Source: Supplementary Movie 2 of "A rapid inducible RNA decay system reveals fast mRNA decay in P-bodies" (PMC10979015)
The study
The authors build a system in which rapamycin joins an RNA decay factor (the C-terminus of SMG7, fused to FRB) to a chosen mRNA through an RNA-binding protein (FKBP-HaloTag-tdMCP). They use it to study mRNA and P-bodies, which are RNA-protein granules in the cytoplasm.

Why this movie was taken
To follow the tagged mRNA and P-bodies live after rapamycin, using the stronger laser setting normally used to track single mRNAs; other movies use weaker excitation. The cell is a mouse embryonic fibroblast whose β-actin (ACTB) mRNA carries 24 MS2 sites. Left: eGFP-DDX6 (green), marking P-bodies. Middle: FKBP-HaloTag-tdMCP with a far-red dye (magenta), which binds the MS2 sites and so reports ACTB mRNA; the protein also carries a nuclear localisation signal. Right: merge. Frames are maximum projections with background subtracted, one every 5 min for 2 h; clock in h:min. The exact delay between adding rapamycin and 00:00 is not stated. Scale bar 5 µm.

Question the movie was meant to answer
How is the mRNA label distributed relative to P-bodies over time after rapamycin under this illumination?

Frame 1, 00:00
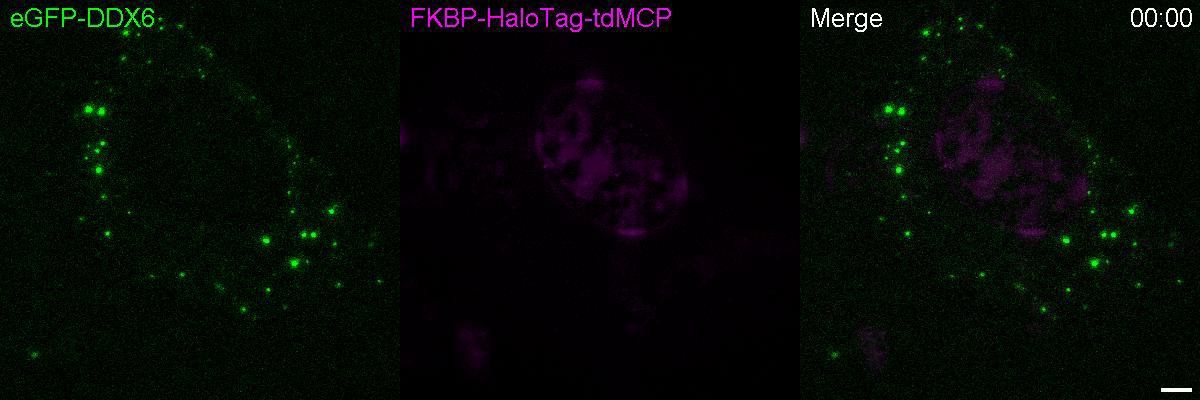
This fibroblast carries β-actin mRNA with 24 MS2 sites, each a docking site for tdMCP, so a single transcript can gather many coat proteins. DDX6, an RNA helicase that represses translation and promotes decapping, marks P-bodies, the condensates where repressed mRNAs and decay factors gather. Rapamycin bridges FKBP on the coat protein to FRB on the SMG7 C-terminus. In nonsense-mediated decay, SMG5-SMG7 brings the CCR4-NOT deadenylase to mRNA, and decapping follows [PMC8233366]. The test is whether mRNA forced to meet this decay factor is lost, accumulates in P-bodies, or both.

At the first time point the cell has many P-bodies, a few large and most small, scattered through the cytoplasm around the nucleus. The coat protein is mostly nuclear, as its localisation signal dictates. Much of this pool is probably free protein, so its brightness does not measure mRNA, and its patchy interior and bright rim caps should not be read as structures, because background subtraction can create them. In the cytoplasm the label is very faint, and no P-body shows tdMCP enrichment, even the large ones beside the nucleus. Dispersed single mRNAs may simply be too dim to see at this display contrast, so the lack of spots does not mean the mRNA is absent. Since rapamycin's lead time is unstated, this may not be an untreated baseline.

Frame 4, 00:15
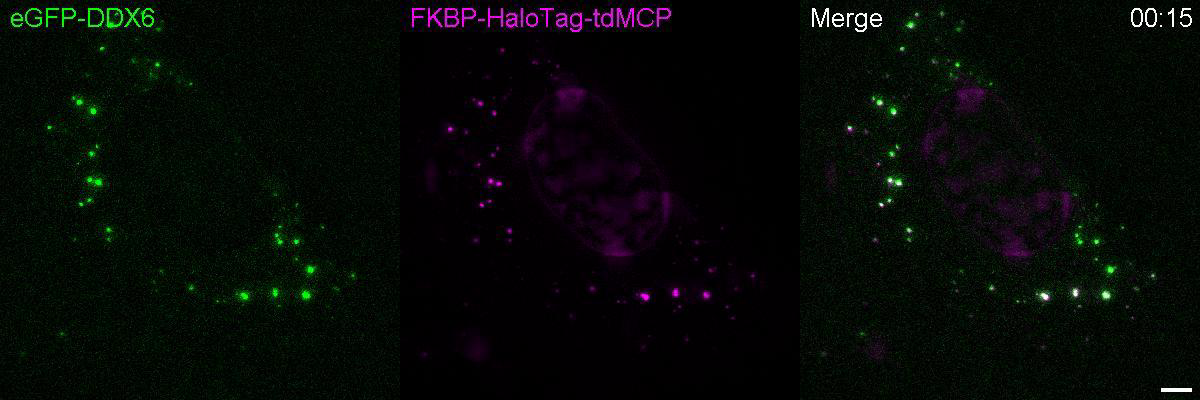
The tagged β-actin mRNA, or at least its coat protein, is now gathering in P-bodies within minutes. tdMCP first appears at 00:05 as faint cytoplasmic points, nearly all on DDX6 bodies: several small ones away from the nucleus and two of the large ones on the left flank, while the large bodies toward the lower right carry little. By 00:10 the points are brighter and more numerous, about three quarters of the distinct P-bodies carry label, and roughly a fifth of the punctate signal lies where there is little DDX6. By 00:15 that fraction has fallen below a tenth and the strongest points sit on large P-bodies below the nucleus. So 00:00 caught the cell before, or just at the start of, this response.

Each transcript can carry many coat proteins, so rapamycin probably gives it many SMG7 C-termini, whose decay-factor contacts could hold it in P-bodies. The points with little DDX6 at 00:10 could be mRNA clusters on their way to P-bodies, or new P-bodies still too poor in DDX6 to see. Uptake is uneven: P-bodies along the right flank of the nucleus remain nearly free of label. Brighter spots show concentration, not decay; coat protein recruited without mRNA, or MS2 fragments left after decay, would look the same.

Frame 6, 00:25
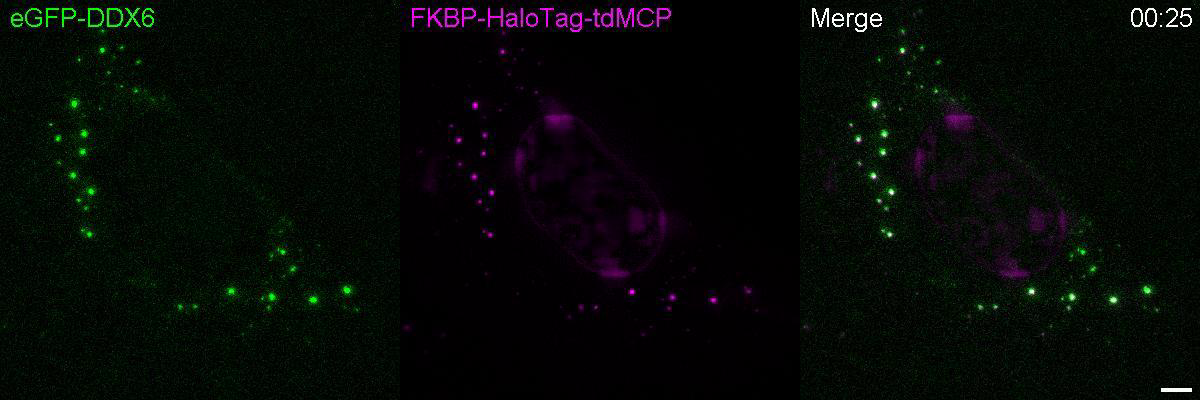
The tdMCP label is now held almost entirely within P-bodies: from 00:15 to 00:25 more than nine tenths of the punctate cytoplasmic signal overlaps DDX6, and few points lie elsewhere. Along the left flank of the nucleus, nearly every distinct DDX6 body carries tdMCP by 00:20 and still does at 00:25. These bodies do not clearly gain DDX6 as they hold the label, so captured mRNA, with its bound SMG7 fragment, is not visibly drawing in more of this P-body protein.

Total P-body label peaks at 00:15-00:20, so the fast loading phase is over. The three bright bodies below the nucleus are clearly dimmer in tdMCP by 00:25, by roughly a third, while their DDX6 falls only slightly. Decay, release of the mRNA or bleaching could each do this, with a small contribution from focus.

Capture stays selective: the small P-bodies hugging the right flank remain almost unlabelled, and a large one at the far lower right is only weakly labelled.

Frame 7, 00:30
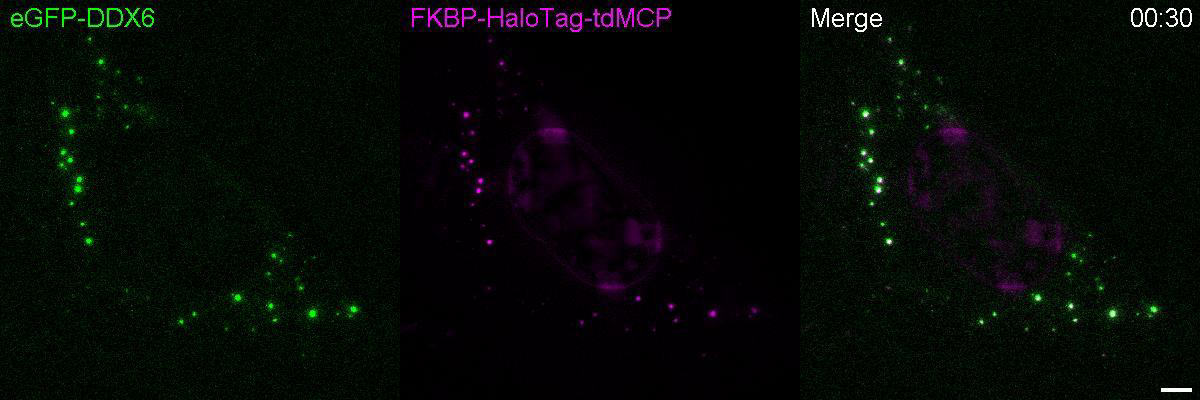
The tdMCP-labelled mRNA stays in P-bodies, but loading has ended and a slow net loss has begun: summed P-body label is nearly a fifth below its 00:20 peak. Along the left flank of the nucleus the larger DDX6 bodies have rearranged from a loose double row into a tighter column, yet they still carry tdMCP, so the label probably travels with them. Two now lie less than 2 µm apart. They may be about to fuse, but they are still separate, and 5 min gaps leave room for chance encounters.

Label remains uneven. Below the nucleus, one large body is slightly brighter in tdMCP while its two neighbours nearer the nucleus are dimmer, which could reflect exchange, decay or focus. The small bodies by the right flank remain mostly DDX6 alone. These may simply have met few tagged transcripts. Persistent spots show retention of coat protein, but not whether the bound mRNA is intact.

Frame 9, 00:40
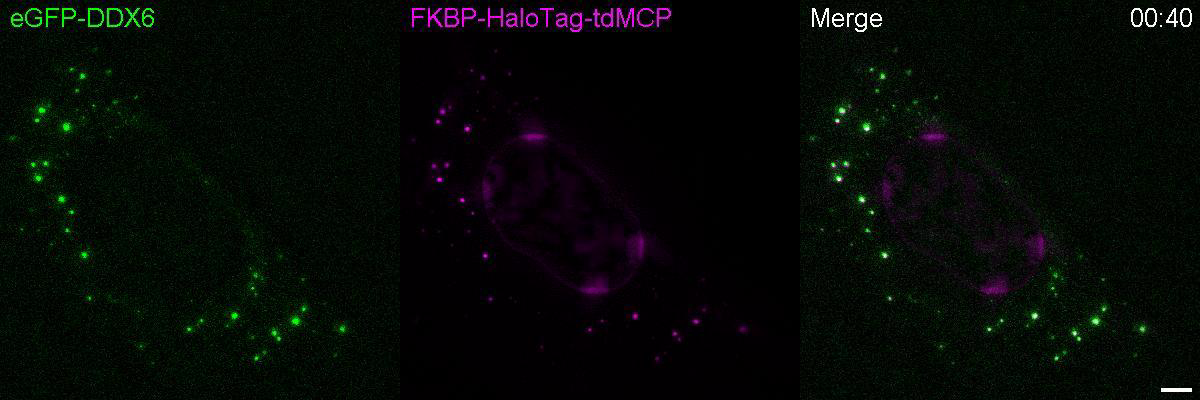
The P-bodies keep their tdMCP while moving through the cytoplasm, so the label behaves as cargo held by them. The left-flank column loosens by 00:35 and becomes separate groups by 00:40, including a triangle of three bodies, all still tdMCP-positive. The close pair seen at 00:30 can no longer be identified, so neither fusion nor separation is established. The nucleus shifts a few micrometres toward this flank, with many bodies moving the same way, which could be cell movement or stage drift.

Loading shows no further broad rise; summed P-body label is about a quarter below its 00:20 peak. Most of the large lower-right bodies look dimmer in tdMCP, from decay, bleaching, release or focus, and the small right-flank bodies remain mostly unlabelled. Almost no tdMCP points are left outside P-bodies, so what leaves these bodies does not build up as visible spots elsewhere. Selective retention thus holds, without revealing whether the mRNA is intact.

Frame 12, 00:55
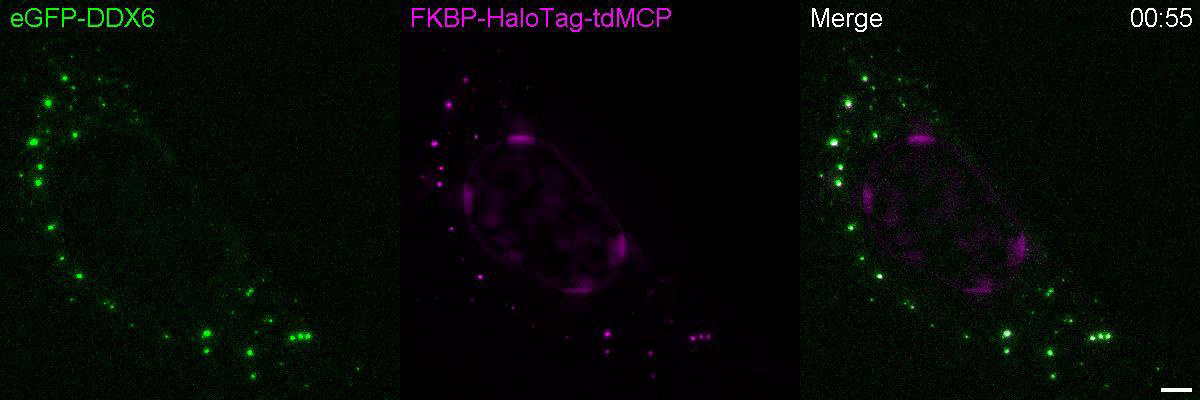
The P-bodies keep rearranging while most bright ones still hold tdMCP, so retention continues, but it is not complete. Along the left flank, the triangle of bodies becomes a tight clump by 00:45, a close group at 00:50 and well-spaced bodies by 00:55. Below and to the right of the nucleus, three bodies probably converge into a row, about 1.3 µm apart, each with its own tdMCP spot. Close approach has therefore not visibly produced one larger body there. P-bodies are known to move along the cytoskeleton, so transport or local crowding could bring them together, but 5 min gaps hide the paths.

Summed P-body label is now about a third below its 00:20 peak. The brightest bodies hold steady over this interval, so the loss falls mainly on weakly labelled ones, through decay, release or bleaching. In a companion cell given rapamycin under weaker light, P-body label had dropped to about a seventh of its peak by this time. Label therefore normally leaves P-bodies faster than here, and bleaching cannot explain why the more strongly lit cell keeps more. Strong light probably stresses the cell and slows decay or release of the mRNA, though this rests on one cell each. Lasting coat protein cannot tell intact mRNA from retained MS2 fragments.

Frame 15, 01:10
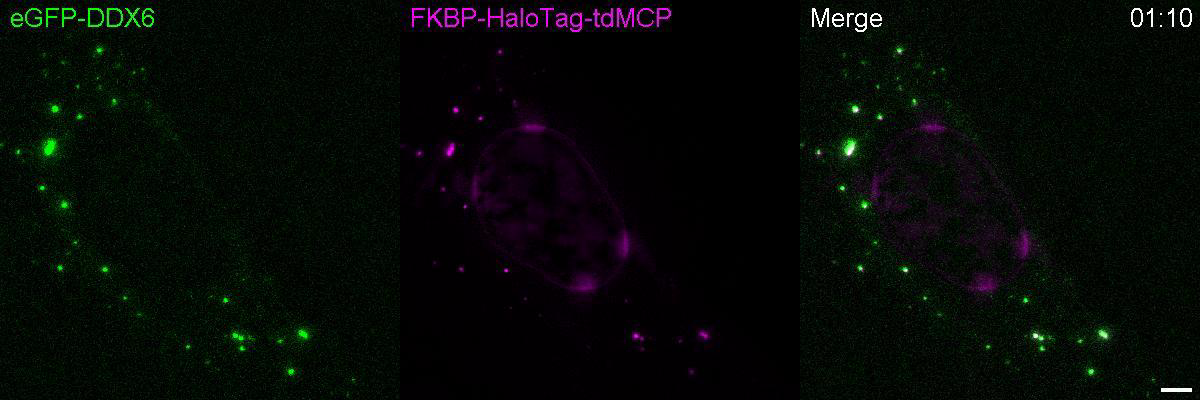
P-bodies now appear to be coming together into larger, tdMCP-rich assemblies, so the tagged mRNA, or its coat protein, is concentrated at fewer sites. Along the left flank, a loose group at 01:00 becomes a close pair of bright bodies by 01:05. By 01:10 one much larger, elongated body sits there, strong in both DDX6 and tdMCP. The three bodies in a row beyond the lower right of the nucleus regroup into a triangle, stay separate at 01:05, then probably give way to one elongated bright body at 01:10, which updates my earlier remark that close approach had produced no larger body.

The left-flank assembly holds about as much tdMCP as the group did together at 01:05, so it grew by merger and not by fresh capture. P-bodies can fuse like liquid droplets, and SMG7-bearing mRNAs might help bridge them. However, a fused droplet should round up, and these are still elongated, so they may be recent fusions or touching bodies the microscope cannot separate. Smaller P-bodies by the right flank remain poorly labelled.

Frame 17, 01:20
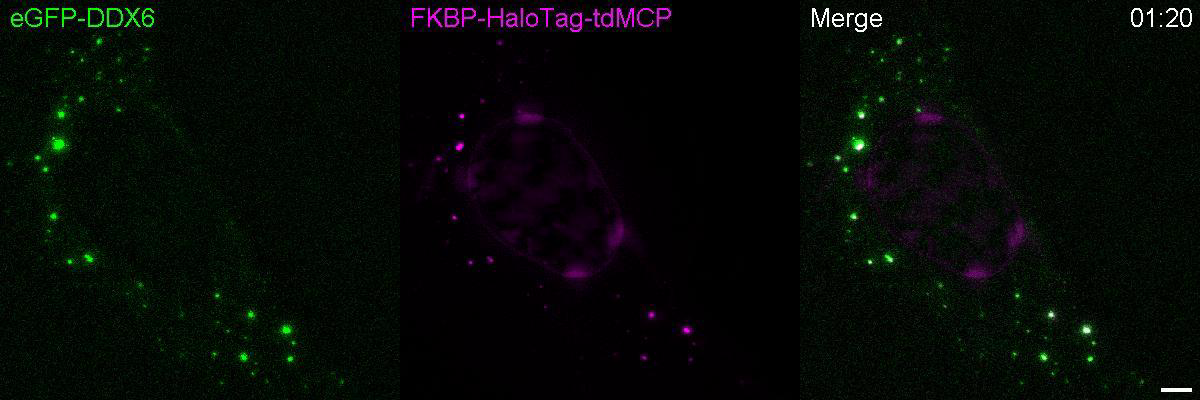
The P-bodies that came together are now rounding up, which strengthens the case for liquid-like fusion. On the left flank, the elongated body of 01:10 is compact and nearly round in both DDX6 and tdMCP by 01:15. The bright body beyond the lower right of the nucleus follows more slowly: it is still somewhat elongated at 01:15, most clearly in tdMCP, and nearly round by 01:20. Surface tension would round a fused droplet in this way, although rotation or overlap in the projection could mimic it. At 01:20 the left body stays round in DDX6 but its tdMCP stretches again, so its contents may still be rearranging, or another labelled body may overlap it.

Below the left flank, three bodies at 01:15 become one plus an elongated body, probably a label-poor P-body meeting a tdMCP-bearing one. Such encounters could spread tagged mRNA without fresh capture. Contact does not always last: the tight cluster below the nucleus at 01:10 has separated by 01:15. Summed P-body tdMCP changes little over these ten minutes.

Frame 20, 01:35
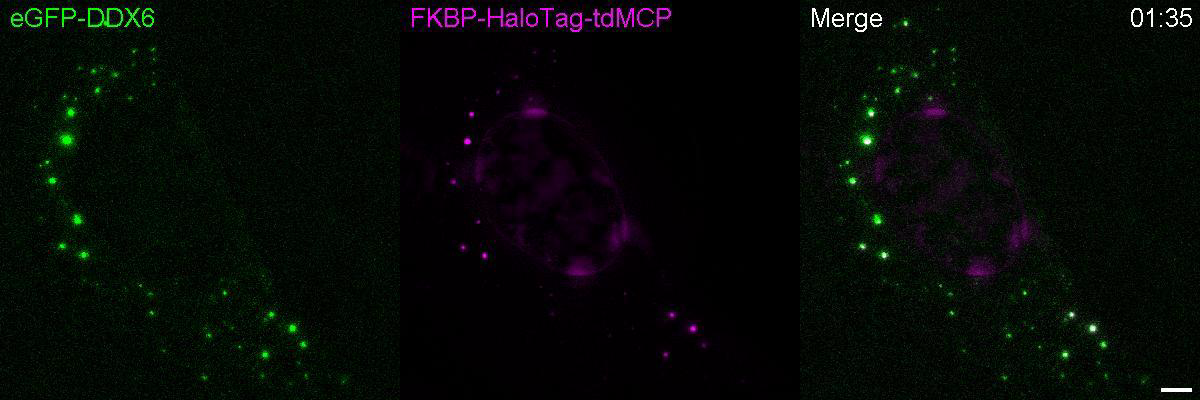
The P-bodies continue to meet, and probably fuse, while holding tdMCP. The large left-flank body settles: its tdMCP, stretched at 01:20, is compact by 01:25 and remains so, as expected if merged contents relax together. The tdMCP appears slightly off-centre in the DDX6 body, but all labelled P-bodies share the same shift of about 0.2 µm in the same direction, so this is an offset between channels and not a subregion rich in mRNA.

Lower on this flank, the elongated body of 01:20 is more compact by 01:25. Just above it, a tdMCP-bearing body has a label-poor neighbour at 01:25 and 01:30, and by 01:35 a single larger DDX6 body lies there with only modest tdMCP. Fusion would dilute the tagged mRNA in this way, although release, decay or bleaching could also weaken the label.

The lower-right bodies keep their tdMCP, and no new broad loading appears. P-body growth by fusion therefore need not mean more captured mRNA.

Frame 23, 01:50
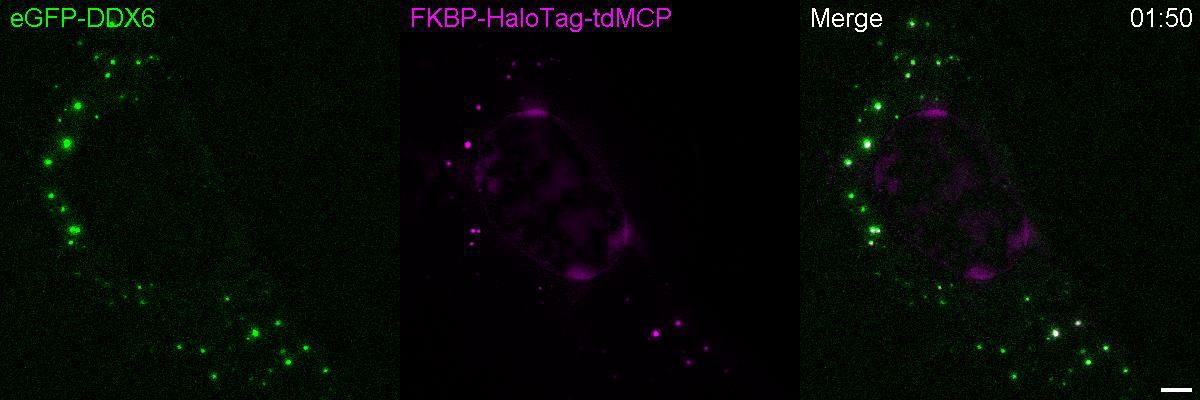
P-bodies keep meeting with mixed outcomes, and tdMCP stays with the brightest of them throughout, so close contact does not commit them to fuse. At the upper left flank, a small label-poor P-body nears a tdMCP-bearing one at 01:40 and touches it at 01:45. By 01:50 a single rounder, tdMCP-positive body remains. This is probably fusion, adding DDX6 with little tagged mRNA, although overlap in the projection could look similar. Beyond the lower right of the nucleus, two strongly labelled bodies come within about 2 µm by 01:45, then sit about 4 µm apart at 01:50, both still labelled.

Lower on the left flank, three bodies draw together by 01:50; two touch but keep distinct tdMCP spots. The larger body seen there at 01:35 is not clearly present at 01:40, where smaller bodies lie nearby, so my reading of it as fusion with dilution is doubtful. The main tdMCP-rich bodies persist without broad new loading, and summed label has levelled off at about three fifths of its early peak. This is consistent with retention but silent on mRNA integrity.

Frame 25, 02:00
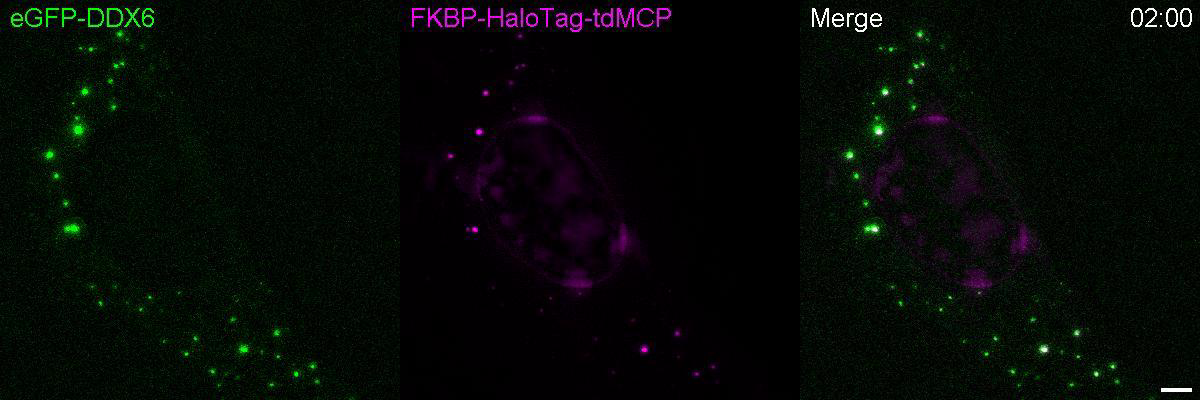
At the end of the movie the P-bodies still hold tdMCP and are still coming together. Lower on the left flank, the touching pair of 01:50 probably fuses by 01:55 into one larger DDX6 body, while the third body sits about 3 µm away. By 02:00 the third body appears to have met the larger one, giving an elongated assembly with a bright and a dim tdMCP spot about 1 µm apart. The label, and probably any attached mRNA, has therefore not mixed there.

Two nearby P-bodies remain almost free of tdMCP, so a shared cytoplasm has not evened out the label. Slow exchange or unequal early capture could explain this. Beyond the lower right of the nucleus, the brightest body keeps its label.

Across two hours, early recruitment gives way to partial loss, mostly within the first hour, and then to stable retention and regrouping: P-bodies end with about three fifths of their peak tdMCP, held mainly in the brightest bodies. In a companion cell under weaker light the label was nearly gone by one hour, so this long retention probably reflects the strong illumination, and mRNA integrity remains unresolved.

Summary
In this fibroblast, rapamycin should link tdMCP-coated β-actin mRNA to the SMG7 C-terminus, whose decay-factor contacts probably hold the mRNA in P-bodies. At 00:00, DDX6 already marks many P-bodies, while visible tdMCP is mostly nuclear and no P-body is enriched. Faint cytoplasmic tdMCP points appear at 00:05, mostly on P-bodies, and brighten by 00:15; at 00:10 about a fifth of the spot signal has little DDX6. From 00:15 over nine tenths of it overlaps P-bodies.

P-body label peaks at 00:15–00:20, falls by about a third in the first hour, mainly from weakly labelled bodies, then levels off near three fifths of the peak. P-bodies carry their tdMCP as they move and regroup. Around 01:10 two groups probably merge into elongated bodies, which round up by 01:15–01:20 without gaining label. Other neighbours come close and separate. At 02:00 several P-bodies remain tdMCP-positive, while others carry little. The system thus moves from recruitment through partial loss to long retention and regrouping. The movie does not show whether the retained RNA is intact.

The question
Largely answered for the visible label. It becomes concentrated in P-bodies and much of it stays there: absent at 00:00, gathering at 00:05–00:15, almost all on DDX6 from 00:15, and persisting at 00:55, 01:35 and 02:00. Overlap is selective, because some P-bodies stay poorly labelled.

The companion movies show that this persistence depends on conditions. Under weaker light, rapamycin loads P-bodies just as fast, but the label falls to about a quarter of its peak by 00:40 and is nearly gone by one hour. After arsenite and rapamycin, about half the peak remains at two hours; arsenite without rapamycin gives no P-body label. So recruitment probably needs rapamycin, and strong light probably acts as a stress that slows clearance. Bleaching would shorten retention under strong light, so it cannot explain the difference. In yeast, osmotic stress stabilises mRNA mainly by inhibiting deadenylation [PMC5349606]. One cell per condition is a thin basis.

The distribution of all β-actin mRNA is not resolved. Dispersed single transcripts may be too dim at this display contrast, and tdMCP could mark intact mRNA, MS2 fragments or coat protein alone.

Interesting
1. Strong light seems to hold the mRNA label in P-bodies, as arsenite does. Stalled deadenylation, decapping or 5′–3′ decay could each trap it. I am moderately sure of the difference and unsure of the blocked step. Varying light dose in many cells, with an antioxidant, stress markers and FISH for β-actin coding sequence and MS2 sites, would test this.

2. P-bodies load unequally: at 00:30 left-flank bodies are rich in tdMCP while small right-flank ones are nearly empty. Local mRNA supply or P-body composition could set capture. The inequality is clear, the cause uncertain. Photobleaching recovery of tdMCP in individual P-bodies would test exchange.

3. P-bodies probably fuse and grow, as at 01:10–01:20. SMG7-coated mRNA might bridge them, but the largest P-bodies also grow under arsenite without rapamycin, and do not under weak light with it, so stress is the better candidate. I am moderately sure of fusion, less sure of its cause. Imaging every few seconds, with no-rapamycin and FRB-only controls at both light levels, would test this.

4. At 02:00 one left-flank assembly holds two unequal tdMCP spots, suggesting that RNA mixes slowly after contact, or that two bodies merely touch. Confidence is low. Fast super-resolution imaging, or bleaching half of a fused body, would distinguish these.

